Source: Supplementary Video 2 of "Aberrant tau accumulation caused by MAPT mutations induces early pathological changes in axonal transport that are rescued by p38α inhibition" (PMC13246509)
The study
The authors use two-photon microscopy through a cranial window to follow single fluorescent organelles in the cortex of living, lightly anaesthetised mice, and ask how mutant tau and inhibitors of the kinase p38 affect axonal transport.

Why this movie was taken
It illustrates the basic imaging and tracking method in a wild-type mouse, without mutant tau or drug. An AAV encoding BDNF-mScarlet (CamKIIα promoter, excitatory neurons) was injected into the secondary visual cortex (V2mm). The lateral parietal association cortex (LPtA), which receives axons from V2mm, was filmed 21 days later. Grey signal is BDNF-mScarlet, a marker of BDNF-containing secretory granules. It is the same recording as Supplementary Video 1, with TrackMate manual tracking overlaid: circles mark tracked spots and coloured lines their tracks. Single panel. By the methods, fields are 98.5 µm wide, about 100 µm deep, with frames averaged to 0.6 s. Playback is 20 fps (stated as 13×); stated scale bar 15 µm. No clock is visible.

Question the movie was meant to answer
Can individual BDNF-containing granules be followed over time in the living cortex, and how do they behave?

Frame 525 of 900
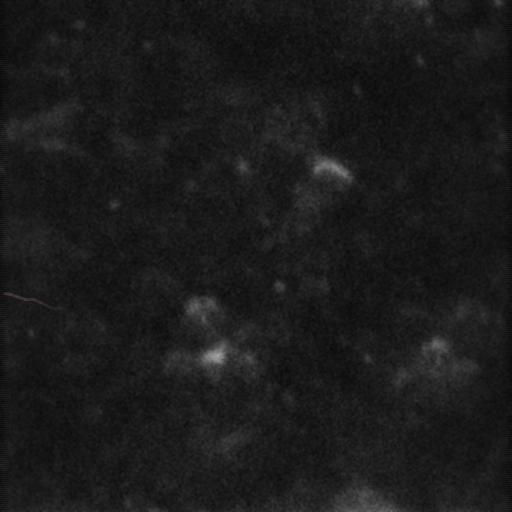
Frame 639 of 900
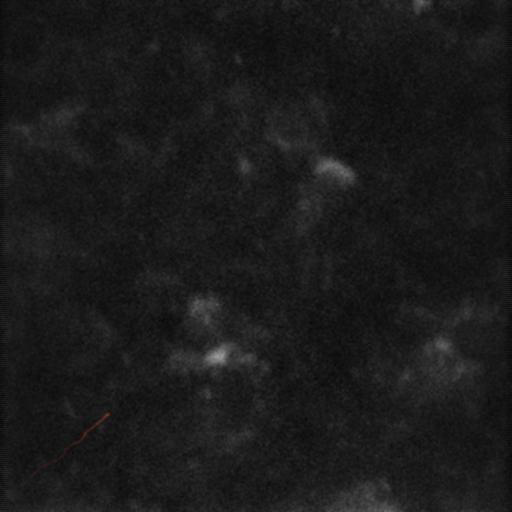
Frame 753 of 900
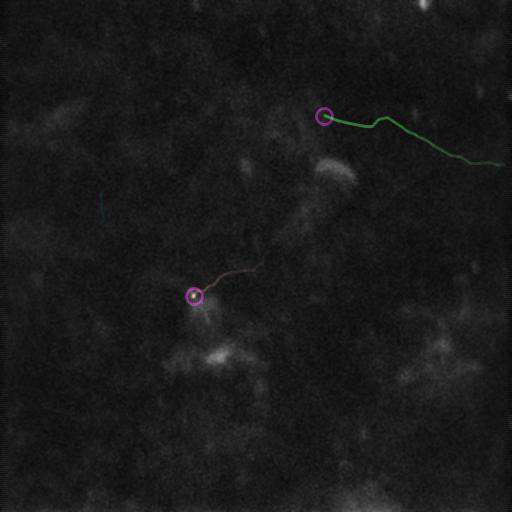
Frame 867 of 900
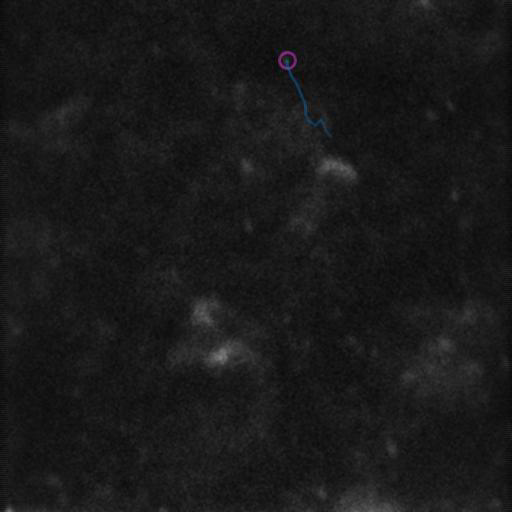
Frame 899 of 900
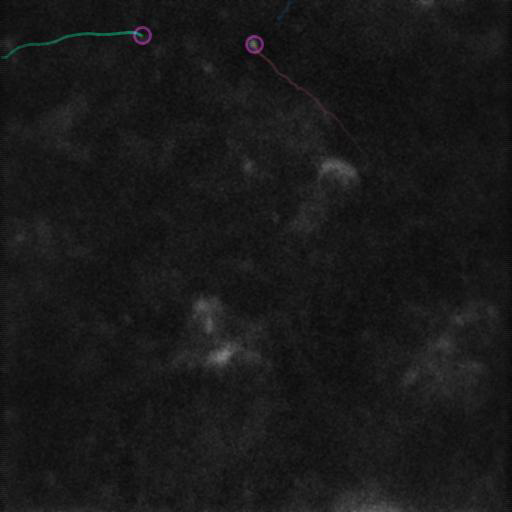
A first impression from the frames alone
One small site repeatedly holds passing BDNF granules. Seen: the slow bright granule stands nearly still for about 12 s at the edge of this patch and then leaves. Around frame 822 an untracked punctum rests on the patch for nearly 30 s. At frame 899 a punctum is again present at what looks like the same spot within the patch. An earlier fast run also ended at this patch. Established elsewhere: dense-core vesicles pause more often at synapses in mouse cortical axons. Inference: the patch may mark a bouton or other axonal specialisation that acts as a recurrent capture-and-release station. Alternatives are an axon dipping through focus, or a static spot inside the patch that focus drift reveals intermittently.

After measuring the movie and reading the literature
Repeated catching of BDNF granules not shown
In one recording from living mouse cortex, only two of four events read as one small spot repeatedly catching BDNF granules happened at that spot: a flare of about 26 seconds, with no granule seen to arrive or leave, and a weak brightening cut off by the end of the movie.

Tests the claim needs, first. Same place: failed for 2 of 4 events. Granules seen to arrive and leave: 0 of 4 at the spot. More stops than at matched points on the same routes: could not be run, because too few tracks were recovered. Synapse marker, depth stack and a second recording: not available. I therefore do not accept a recurrent capture site.

A bright granule does stop for about 11 s (frames 741-759) and moves on, also in Video 1 without overlay. It stops 5.9 µm from the later resting spot, at a place dark before and used only once.

A punctum then brightens at the lower tip of the patch for about 26 s (frames 803-845), far above the field's variation. A dimmer peak was there at all earlier times sampled. Brightness doubles and returns to its starting level. Around the rise and fall, nothing nearby exceeds background, while the slow granule is obvious to the same test. A granule as dim as the fast one could be missed, and one could enter along the optical axis.

From frame 893 the spot brightens again, more weakly, within 0.4-1.3 µm, until the file ends. It fails the flare test. This is the only support for recurrence.

The fast run's last tracked position is about 3 px from the spot, but no signal stays there. It was lost against a bright patch. The punctum above at frames 181-183 appears to be another granule.

Cause of the flare is untested. A single stop (about 55%) and a depth or content change in a fixed structure (about 40%) both remain. Against the second: the rest of the field did not step, a focus proxy gave no support, and only 3 of 92 persistent peaks flared for 10 s or more. Against the first: the existing peak, the loss of signal beside it and the unseen arrival. My first reading gave more weight to depth change; the rarity result lowered it.

Some other places in this field repeat more than a uniform null predicts, but the target is not among them. That null ignores routes, and these sites were not followed up.

The paper's in vivo transport figures were all opened; they give pause frequency and duration, not pause location. Preferential pausing of dense-core vesicles at synapses in mouse cortex is already published (PMC9718525). What remains is one pause and one flare, in one recording, both ordinary.

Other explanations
1) One real stop of an untracked granule at the spot, about 55% for the first flare. For: punctate, about double brightness, edges of a few seconds, rare, field still. Against: existing peak at the same pixels, no arrival or exit seen, level returns exactly to baseline.
2) Depth or content change of a fixed structure, about 40%. For: change in place, loss of signal at the neighbouring sub-peak, another sub-peak varying DoG 19-43, slow lateral tissue drift. Against: no field-wide step, no proxy support, flares rare at other fixed peaks.
3) Recurrent capture-and-release site or bouton, about 6%. For: second brightening within 0.4-1.3 µm; route of the fast run. Against: one flare passes the test in 900 frames, the run did not stop, the clear pause is elsewhere.
4) Overlay or compression artefact, under 2%: pause and flare are in unannotated Video 1.
Dwell null: 27 transient dwells after frame 40 in the field. Same-site pairs within 12 px were 5 against 0.7 expected under uniform placement (95th percentile 2), so some repetition exists in the field, but none of the five pairs is at this spot. With more than one flare: 2 of 92 persistent peaks, 5 of 400 random points; the target is not among them.

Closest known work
Nearest: PMC9718525 (opened in passages): two-photon imaging of NPY-tagged dense-core vesicles in mouse thalamocortical axons; they pause 50% more often than chance within 0.5 µm of synapsin-marked synapses. Same: living mouse cortex, dense-core cargo, pausing that depends on place. Differs: NPY, thalamic axons, synapse marker, many axons. Left as new here: nothing demonstrated. PMC6128875 (opened in passages): BDNF-mCherry transport and pausing in cultured cortical axons; no repeat site in the passages read. PMC13202839 (opened in passages): capture of circulating peptidergic vesicles in fly clock-neuron terminals.

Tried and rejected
Focus proxy from other bright structures: not decisive (R2 0.92; null 95th percentile 0.92). Isolated static puncta as focus controls: almost no signal at the chosen positions. Per-track pause null: only 16 circle fragments recovered and the slow granule missed, so no statistic; the route-matched test the claim needs was therefore not done. Simple peak list for arrivals: noise peaks as high as the dim fast granule, so replaced by the residual test with bright control. Duplicate frames: none in Video 1.

